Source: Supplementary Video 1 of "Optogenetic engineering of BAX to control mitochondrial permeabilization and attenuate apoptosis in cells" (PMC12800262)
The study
The authors build light-controlled versions of BAX, a protein involved in apoptosis, and test them in cultured human neonatal dermal fibroblasts. Cells transiently express mCherry-tagged BAX (S184E) fused to CRY2, plus the mitochondrial outer membrane protein TOMM20 fused to CIB1 and GFP. Blue light makes CRY2 bind CIB1. Two systems are compared: in HBT, CRY2 sits upstream of whole BAX; in DBT, CRY2 is inserted between BAX helices α8 and α9.

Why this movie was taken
To compare HBT and DBT cells live, with and without the drug cisplatin. The frames seen are greyscale transmitted-light views, with no fluorescence. Labelled clips appear to play one after another: the first frame reads "HBT (Blue Light Only)", the last "DBT (Blue Light + Cisplatin)"; any clips between are not known. The hh:mm clock reads 00:00 in both, so it seems to restart. The methods give 200 µM cisplatin and 1 s blue-light pulses every 5 min for 3 h; that these apply to every clip is assumed. Scale bar 500 µm.

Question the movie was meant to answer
Do cell shape and the cell layer change over time, and does this differ between constructs and with or without cisplatin?

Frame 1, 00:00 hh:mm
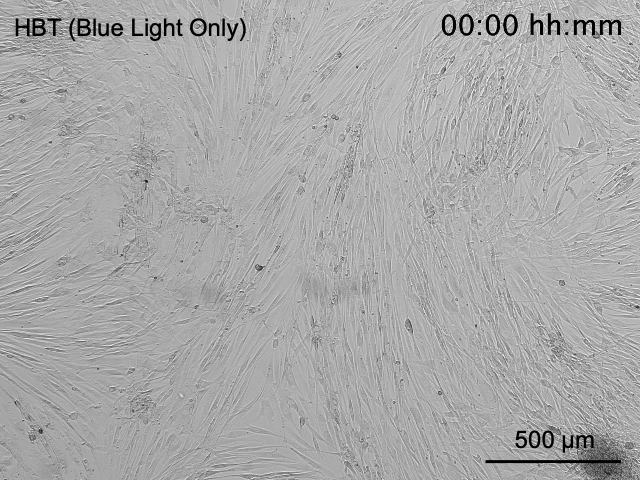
These human dermal fibroblasts form an adherent, nearly confluent layer, and the experiment asks whether light can push them into apoptosis by moving BAX onto their mitochondria. In healthy cells, BAX cycles through the cytosol; when activated, it inserts into the mitochondrial outer membrane and oligomerises, and the resulting pores release cytochrome c and activate caspases. The S184E substitution, in the tail helix α9, keeps BAX in the cytosol and lowers its killing activity (PMC2954808). Here blue light should make CRY2 bind CIB1 on TOMM20, bringing BAX to that membrane. In HeLa cells, tethering BAX(S184E) to the import receptor TOM20 was enough to rupture the outer membrane (PMC12017856), but fibroblasts may resist; cisplatin, which damages DNA and engages pro-apoptotic signalling, probably tests whether added stress matters. This HBT clip, with CRY2 upstream of whole BAX, has light but no drug.

At the start, most fibroblasts are well spread and attached: long spindles lie parallel in bundles that curve into neighbouring domains, the usual order of crowded fibroblasts. Where domains meet, cells are disordered and clumped, and scattered small, dark, rounded bodies are probably dying cells or debris already present, perhaps from transfection. These set the baseline. Without fluorescence, transfected cells and BAX location cannot be identified; later shrinkage, rounding or gaps would report only the downstream outcome.

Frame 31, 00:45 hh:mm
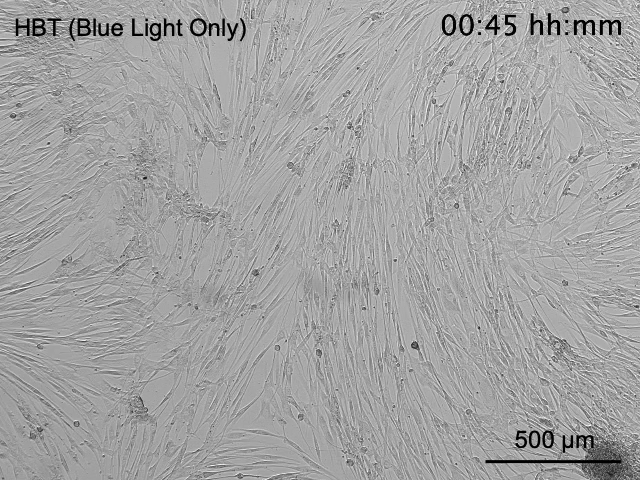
The fibroblast layer is beginning to contract under blue light alone: cells narrow and pull away from their neighbours, so thin slits and a few wider gaps open. The clearest gap lies beside a disordered clump at a domain boundary, where a cell lets go and draws back from about 00:20 and bare substrate shows by 00:40. Crowded spots tighten at the same time: the patch at the lower domain boundary packs into a dark, compact clump, and the large aggregate at the layer's edge gains a sharper, denser rim. Most cells nevertheless remain attached and aligned in their bundles, so this is retraction more than detachment. Sharper cell outlines may partly reflect focus drift, but the gaps are real.

A few cells also round up. One short, dark cell became a compact ball within about 5 minutes and stayed round, which could be early death or mitosis.

HBT recruitment could be opening BAX pores, with caspases then cutting the cytoskeleton and adhesions. However, the thinning is widespread, and transient transfection probably reaches only some cells, so actomyosin contraction from light, handling or transfection stress could contribute. These frames cannot separate the causes.

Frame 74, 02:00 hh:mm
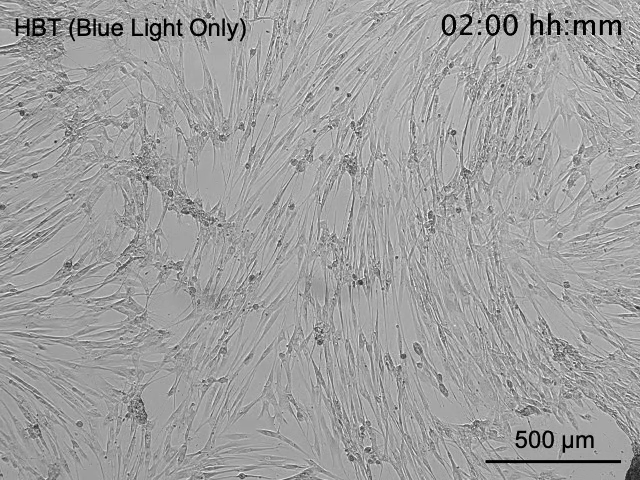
The fibroblast layer is now tearing under its own tension. Where adhesions give way, cells recoil along their bundles and pile into compact clumps, leaving bare substrate. Beside the dense aggregate at the layer's edge, strands part and a clearing opens, mostly between about 01:00 and 01:25, as the aggregate tightens and withdraws from the layer, probably pulled by its own contraction or that of cells beyond the field. Below the domain-boundary clump, a small slit present by 00:55 widens as the strands across it give way in turn, merging into one large hole by about 01:50. Another hole opens between 01:40 and 02:00 within the bundle next to the clearing.

This stepwise opening suggests that tension builds until local anchorage fails, with the load passing to neighbours. Death of a few transfected cells could therefore disrupt many others, but general contraction would look similar. Round, dark cells are more numerous, consistent with apoptosis but not proof of it. The cell that rounded in the first minutes becomes oval by 01:20 without visibly dividing or fragmenting, so its fate remains unclear. Most fibroblasts are still elongated and attached, so disruption is patchy rather than wholesale.

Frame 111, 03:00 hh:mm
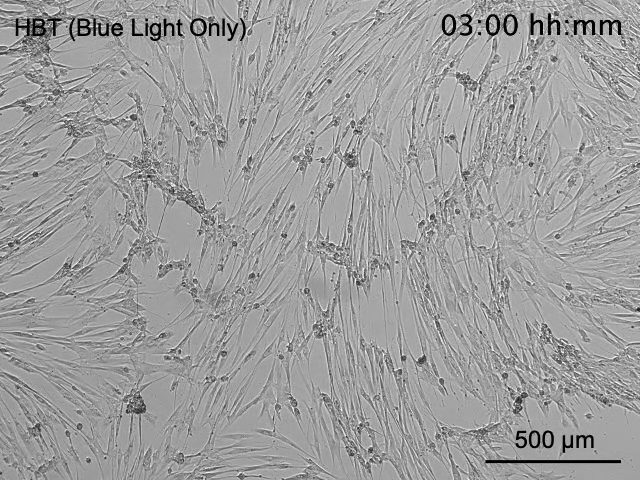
Retraction now becomes local collapse: fibroblasts lose their hold and draw into compact clumps, still tethered by taut, thin processes. In the central bundle, a loose row of dark cells already present at 02:00 tightens into a band across its long axis between about 02:30 and 02:50, with bare substrate beside it. At the lower domain boundary, the clump that has been compact since the first hour tightens into a smooth ball on a few stretched stalks by 02:30, and a new clump condenses in the upper bundle by 02:50. These separate failures fit distributed loss of anchorage under tension, rather than one tear spreading.

Some cells also condense individually. The large oval cell followed earlier shrinks abruptly between 02:20 and 02:30 into a dark, compact body that persists without visible division, favouring death over mitosis. Cells bordering the clearing likewise become dark and rounded. Apoptosis through BAX pores and caspases is plausible, but many spindles remain attached after 3 h. Perhaps only some cells express enough construct, or resist it; without a dark control, light-driven BAX cannot be separated from general stress.

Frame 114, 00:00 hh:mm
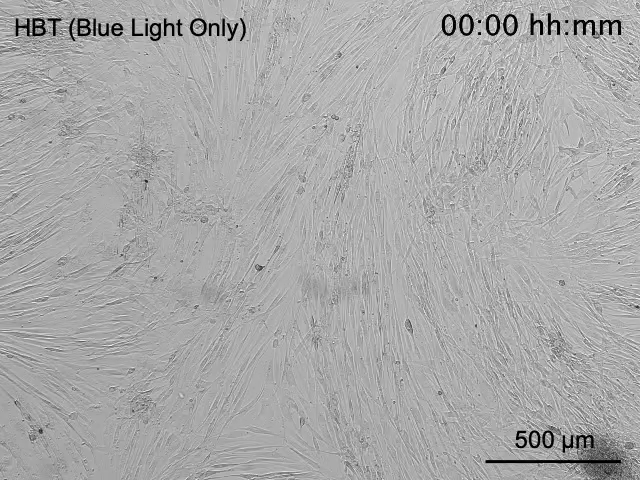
The fibroblasts have not recovered: the clock has restarted and the same field is back in its intact starting state, so the HBT light-only clip is replaying and no new biology has occurred.

The direct start-to-end comparison adds one thing. Several final clumps form where cells were already piled up or disordered: at the left domain boundary, at the lower-left patch that becomes a dense ball, in the upper central bundle, and in the curved bundle beside the clearing. Collapse therefore probably gathers at pre-existing weak or crowded spots, where cells may hold more to each other than to the substrate and contracting neighbours are reeled in. The band across the central bundle has no such obvious precursor, so this is not the whole explanation. That bias fits tension acting on layer architecture, whether light-activated BAX or general stress starts it, and does not tell them apart.

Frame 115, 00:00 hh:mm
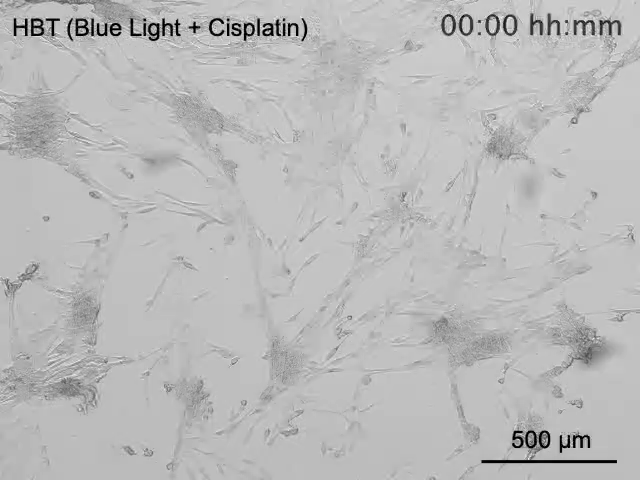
The fibroblasts in this new clip, HBT with light plus cisplatin, start as a gappy network rather than a sheet. This is a different culture, so the contrast with the intact light-only layer is not a change over time. Dense nodes of cells lie a few hundred micrometres apart, joined by cords of aligned spindles across bare substrate, which takes up roughly a third of the field. Most cells are still attached spindles; rounded cells are few and sit mainly beside the nodes.

The nodes and cords suggest that contraction has already gathered cells where they hold to one another, with surviving bundles carrying tension. Because this precedes the clip's clock, light pulses within this recording cannot have caused it. Cisplatin given beforehand is one explanation; its DNA damage could activate BAX through p53 and BH3-only proteins. Transfection stress, light-independent construct activity, sparser plating or poorer attachment could do the same. Any light effect must therefore be judged by further change from this gappy baseline, not by the clip's final appearance.

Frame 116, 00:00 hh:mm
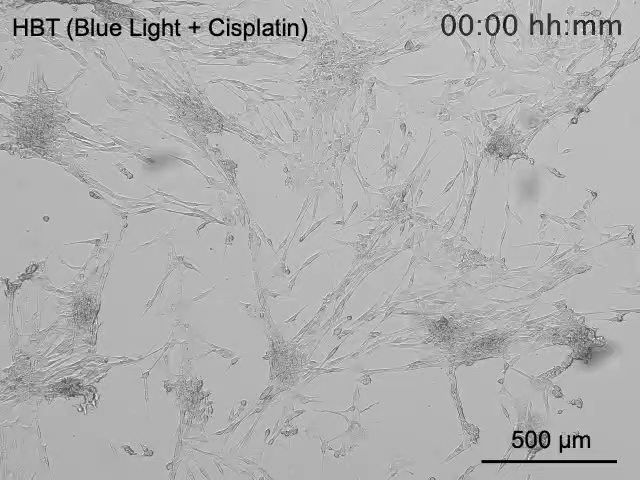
The fibroblasts have not changed: the clock still reads 00:00, and every clump, cord and rounded cell keeps its place. The same starting state is simply better resolved, so the added detail is not cells spreading or recovering.

The detail shows how much anchored tissue this culture still has. Elongated, attached fibroblasts bridge the spaces between the clumps as a sparse network, especially across the upper centre, around a granular, crowded patch, and above the paired clump at lower right. That pair is two dense cores within one continuous bundle, with aligned spindles running into them, as expected if contractile cells pull toward shared nodes. Rounded cells crowd the margins of the rightmost and lower-left aggregates, where detachment or death is probably most advanced.

The many anchored cells between the nodes could yet retract or die. Nothing here shows a response to light or cisplatin.

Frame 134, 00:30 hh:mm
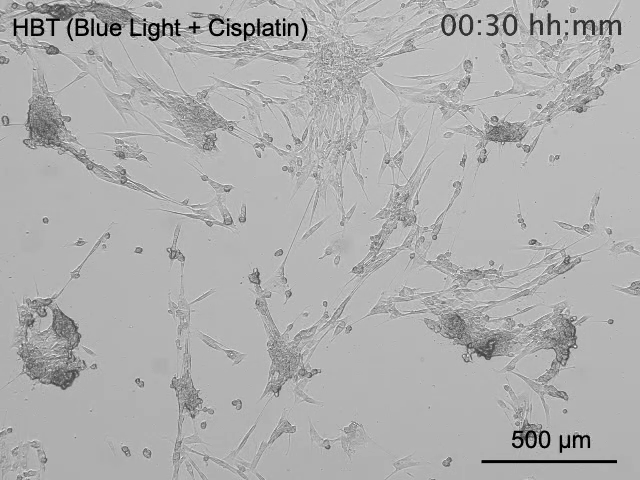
The fibroblast network is breaking apart cord by cord as its cells lose anchorage while still contracting. The long cord running down to the Y-shaped central clump draws into a thin, taut strand by 00:05, then parts between 00:05 and 00:10, leaving a short stump capped by rounded cells. The cord below the paired clump is gone by 00:15, when a dark knot appears on the clump's underside, probably the recoiled cells. The lower-left mesh has lost its upper tie by 00:05, pulls into a compact island by 00:15 and loses its side tether by 00:20. Recoil shows that these cells still generate force, so they have not simply died and fallen off.

More cells are rounded, although the upper-central cells remain largely spread and attached. Caspase cleavage of adhesion proteins and of ROCK1, known to drive apoptotic contraction (PMC8087448), could explain this. Yet retraction is evident by 00:05, after perhaps one or two pulses, so failure was probably already under way. Collapse outpaces the light-only clip, but the gappy baseline prevents attributing that to cisplatin–light synergy.

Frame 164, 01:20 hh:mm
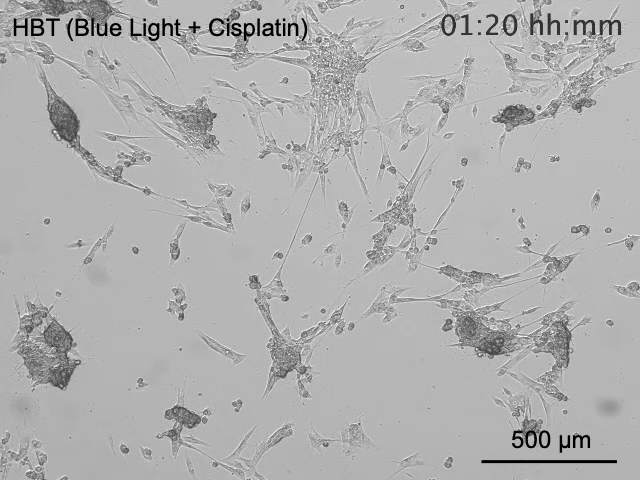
The fibroblasts are moving from broken cords to separate, self-contracting islands, with more cells rounding as they lose anchorage. The vertical cord left of the Y-shaped clump fails in sequence: it parts near its upper end by 00:35, its lower part recoils into a dark knot by 00:45, and the middle cells, left on a thin thread, gather into a rounded cluster, cut free when that thread is lost by 01:10. The upper-left aggregate loses its side attachments by 00:40 and pulls into a smooth spindle between two remaining cords, so its cells now probably hold mainly to one another.

The upper-central patch, crowded and granular from the start, draws in its edges while the strands below it become thinner and tauter, so the sparser areas are failing too. Yet the lone spindle left of the Y-shaped clump stays spread. It may be untransfected or resistant, or simply carry no load from neighbours; cisplatin in the medium has not rounded every cell. Apoptosis remains plausible, but blebbing is not resolved here.

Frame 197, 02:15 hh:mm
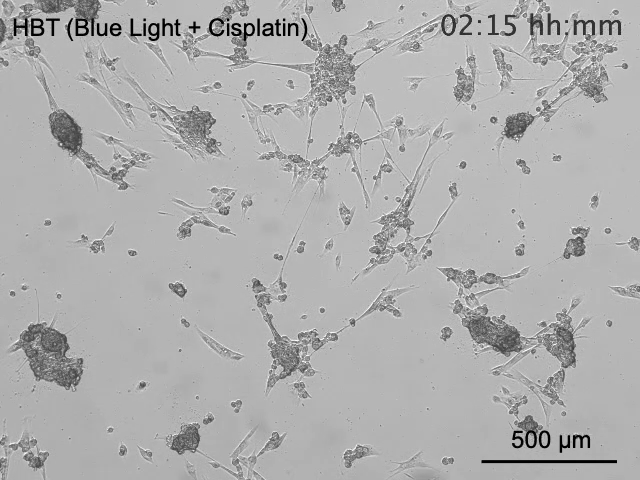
The fibroblasts are now failing as single cells as well as tearing apart as a network. The upper-central sheet splits: its core draws into a knobbly ball of rounded cells by about 02:05, while its lower strands gather into a second node. The cord from the bundle above the paired clump toward the right parts between 01:35 and 01:45, and the released cells there condense into a compact knot by 02:05. A small cell left between the broken ends shortens to a blunt oval by 01:45, so separation from neighbours may hasten loss of anchorage. The tether to the paired clump's left thins to a thread before vanishing by 02:15, as if cells drain from it before it breaks.

Near the lower edge, away from the main cords, a spread patch reels in a rounded neighbour along a fine strand by 01:45 and then rounds with it into a small cluster, while a spread cell close by keeps its shape. Even small, isolated groups therefore load one another, so network tension and failure of adhesion within cells cannot be told apart here; caspase activity or direct cisplatin toxicity could cause the latter. The lone spindle is still spread, so susceptibility differs between cells, and BAX's role remains unresolved.

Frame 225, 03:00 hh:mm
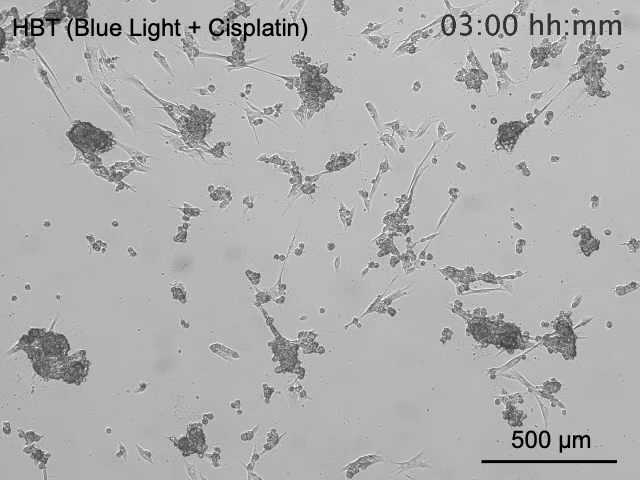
Adhesion is now failing even in fibroblasts with no visible tether. The lone spindle left of the Y-shaped clump, about 195 µm long at 02:50 and still spread at 02:55, draws in both tips to become a blunt capsule of about 120 µm by 03:00, so it was delayed rather than resistant. A second spindle, above the upper-central node, also loses its pointed upper tip by 03:00. With no neighbour visibly pulling on the lone cell at this stage, its failure is probably cell-intrinsic. In other cells, BAX pores open abruptly after variable delays, which would fit, but cisplatin toxicity or general stress could do the same.

The network keeps fragmenting too. The upper-central core loses its stout lower tethers between 02:20 and 02:30, keeping only a hair-thin thread, and compacts toward its remaining side anchor, while the node below tightens into a smooth, spindle-shaped cluster. The upper-left aggregate shifts toward its lower attachments, so these islands still generate force. The Y-shaped clump's right arm separates by 03:00.

Some spindles remain attached after 3 h, so loss is extensive but incomplete. The gappy baseline still prevents crediting light, BAX or cisplatin separately.

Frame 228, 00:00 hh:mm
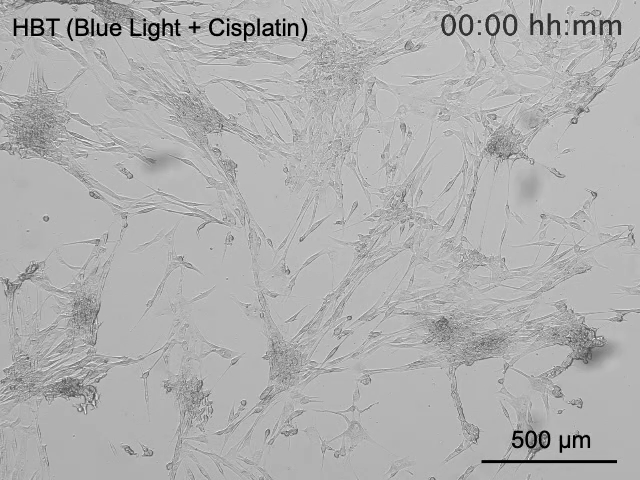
The fibroblasts have not respread: the clock has restarted and the same culture is back in its starting network, so this is a replay.

Set against the 03:00 state, the starting culture was gappy but most of its cells were attached spindles and few were rounded, so most rounding happened during the recording. Bare substrate grew from about a third of the field to more than half. What starts this remains open, since prior cisplatin exposure is unknown and there is no cisplatin-only control here.

Most of the large final clumps form at or near existing dense nodes. In the lower-left mesh, several nodes and the strands between them end as one compact island, probably through actomyosin contraction as anchorage fails. The bundle framing the left-hand gap leaves only small rounded clusters, so some of its cells were probably reeled into aggregates or shed. The "lone" spindle starts in contact with a neighbouring strand, so it was not always free of load, and its late rounding is only modest evidence for cell-intrinsic failure.

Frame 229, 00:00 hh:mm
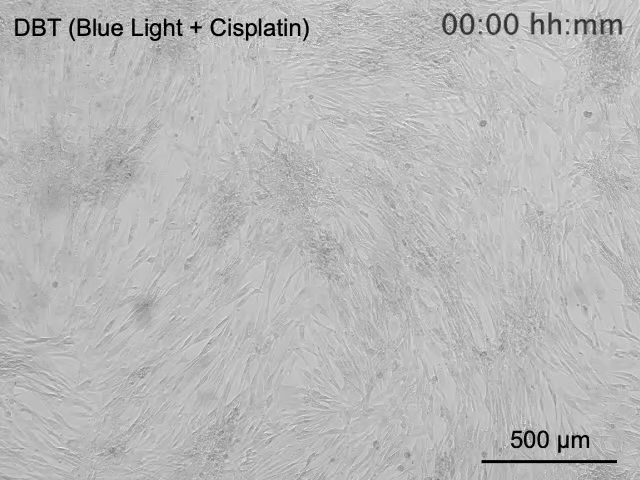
The fibroblasts in this new clip, DBT with light plus cisplatin, start as a largely intact, nearly confluent layer. This is a different culture, so nothing has healed. Spindles lie spread and aligned in curving bundles, with crowded, disordered patches between them. Only a few rounded cells and one obvious sparse area near the right edge break the pattern, and cell-free gaps and taut cords are largely absent.

In DBT, CRY2 sits between helices α8 and α9. In BAX generally, α9 packs into a groove when the protein is inactive and anchors it in the membrane when active, so the insertion could alter both autoinhibition and membrane insertion; how is not shown here.

If cisplatin exposure was matched, the intact start argues against drug pretreatment alone explaining the gappy HBT baseline; construct leakiness, transfection stress or plating density remain possible. Different starting densities also complicate any HBT–DBT comparison, so the change within this clip matters most.

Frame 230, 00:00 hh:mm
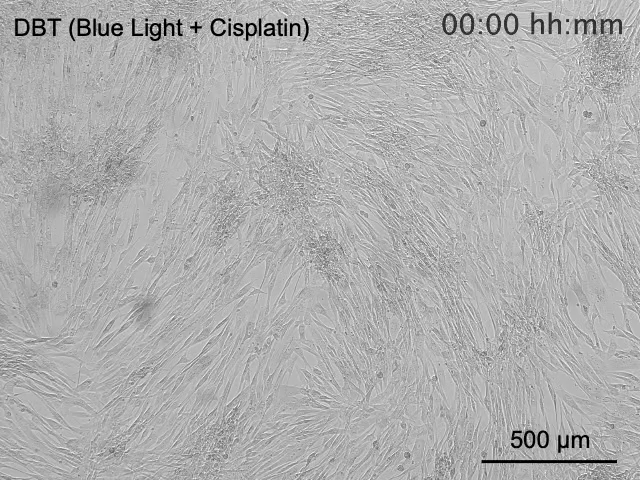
The fibroblasts have not changed: the clock still reads 00:00 and each bundle, crowded patch and rounded cell keeps its place. The same moment is only better resolved, so the crisper cell outlines are not retraction.

The detail does refine the baseline. Most cells are attached spindles with long, tapered ends, but small openings already separate some of them, notably beside the large crowded patch at left and where bundles fan apart in the lower centre. These openings lack the taut cords and dense nodes of the HBT plus cisplatin culture.

In the crowded patches, short, disordered cells probably overlap. In both HBT clips, many later clumps formed at such dense sites, so these are places to watch. If collapse here depends on tension, the openings should widen as cells draw toward the patches. No response to light or cisplatin is visible yet.

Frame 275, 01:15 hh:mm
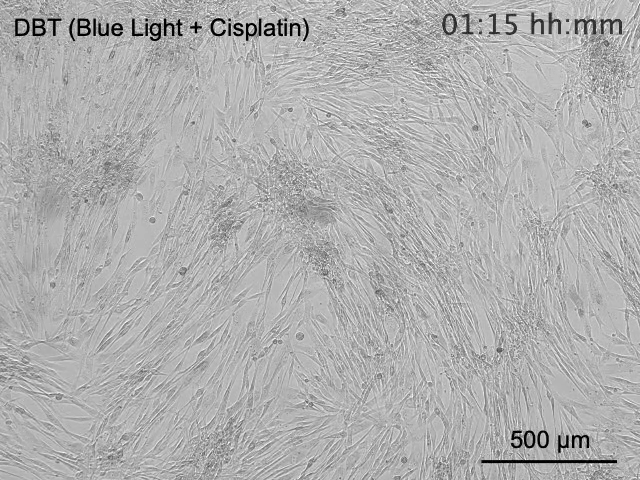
The fibroblast layer is holding together while a scattering of its cells loses anchorage one by one. In the gap beside the left crowded patch, a spindle with a trailing tail pulls in to an oval between 00:15 and 00:20 and is round by about 00:30, and a cell at the gap's lower right compacts into a dark ball by 01:15. At the lower right, a dark elongated cell beside a crowded patch condenses between about 00:15 and 00:35 and stays round. More round bodies appear below the central patches by 00:35. Spindles also narrow slightly, so existing openings widen a little, but bundles keep their alignment and no taut cords or abrupt tears form. The apparent darkening of the central patch at 01:15 is floating material, not condensation.

In other work, CRY2 reaches a CIB1-tagged membrane within about 5 s of blue light (PMC9062429), so recruitment should not limit the pace here. Scattered rounding would fit partial transfection with variable delays to BAX pores and caspases, but cisplatin toxicity could also do it, and some bodies may be settling dead cells. If dosing was matched, 75 minutes of light plus cisplatin is not enough to collapse every culture; the gappier HBT layer may have failed faster because it started weaker, so this is not yet a construct difference.

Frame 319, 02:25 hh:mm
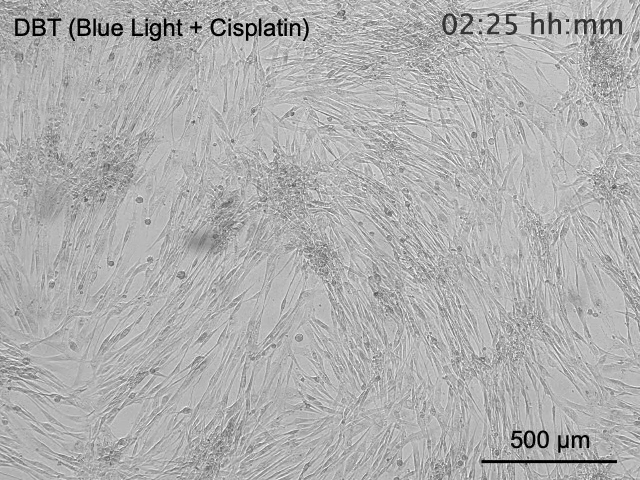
The fibroblast layer still carries its tension without tearing: bundles stay spread and aligned, and the crowded central patches keep ragged edges instead of condensing into balls. Change remains confined to individual cells, which both round in place and are shed. In the sparse area near the right edge, a thin, flat cell retracts between 02:00 and 02:20 and leaves two adjoining round bodies. A few more small round bodies lie in the gap beside the left crowded patch. The dark cell at the lower right, round since about 00:35, disappears within one 5-minute interval, between 01:25 and 01:30, and leaves its neighbours undisturbed. It was therefore probably only loosely held and washed away, since respreading would usually take longer.

The light-only HBT layer, also nearly confluent at first, was tearing by 02:00. If pulses were matched, light exposure alone is a less likely cause of that tearing. DBT may permeabilise mitochondria less or later, perhaps because the insertion alters α9, but expression or culture differences could also explain it. Cisplatin killing usually takes many hours; in one germ-cell tumour line given 50 µM, apoptosis rose only slightly by 6 h (PMC2409982). This layer's survival therefore does not show resistance.

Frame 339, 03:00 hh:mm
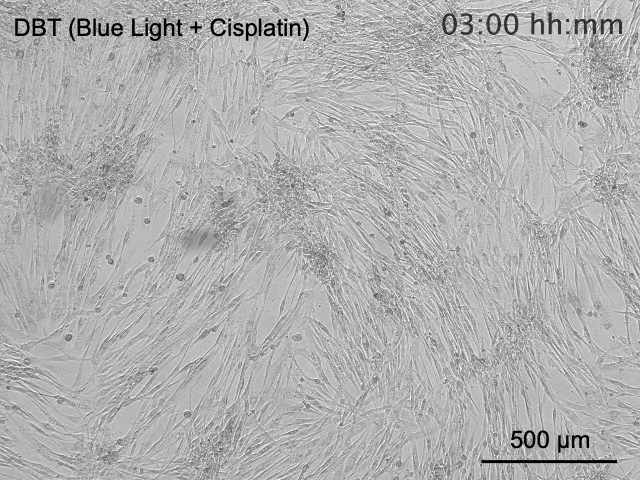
The DBT fibroblasts finish 3 h of recording as an anchored layer, losing individual cells rather than collapsing. At the lower left, a pale oval cell becomes a compact, dark sphere between 02:30 and 02:40 and stays round, so it probably releases its adhesions nearly in place; mitotic rounding is possible. Between about 02:35 and 02:45, other round bodies appear beside the left-hand gap, one next to an existing body; these could have drifted in. In the sparse area near the right edge, the adjoining pair of round bodies stays put to 03:00, while a ruffled body arrives by 02:55 and has moved by 03:00, so some bodies are loose and drifting.

Bundles stay aligned and the crowded patches tighten only slightly, so neighbours still bear the load where cells are lost. Of the three cultures seen, this one changes least. DBT may form fewer or slower pores here, but BAX can release cytochrome c before cell shape changes, so an intact layer does not mean intact mitochondria. Without a DBT light-only clip or expression data, neither construct nor cisplatin effects can be isolated.

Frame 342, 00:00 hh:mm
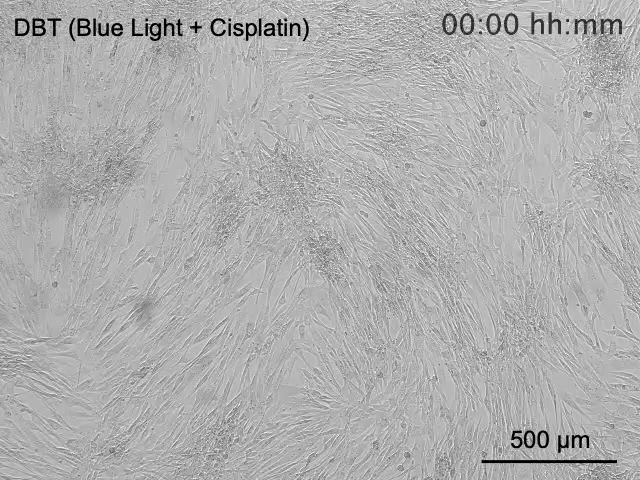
The DBT fibroblasts have not re-spread or recovered: the clock has restarted and the same culture is back in its starting layer, so this is a replay.

Compared directly with 03:00, the layer did contract, though gently. By the end its spindles were thinner, openings between bundles were wider below the central patches and toward the right edge, and the crowded patches at left of centre and far right were somewhat tighter. Sharper focus at the end exaggerates the contrast, but not the wider openings. Actomyosin tension probably drew cells inward here too, while adhesions mostly held, so the difference from HBT looks like one of degree.

The gap beside the left patch starts almost free of the round bodies that later dot it, and across the field such bodies more than double in number, a net gain made partly by cells that rounded in place. Whether BAX, cisplatin or general stress drives this remains unresolved.

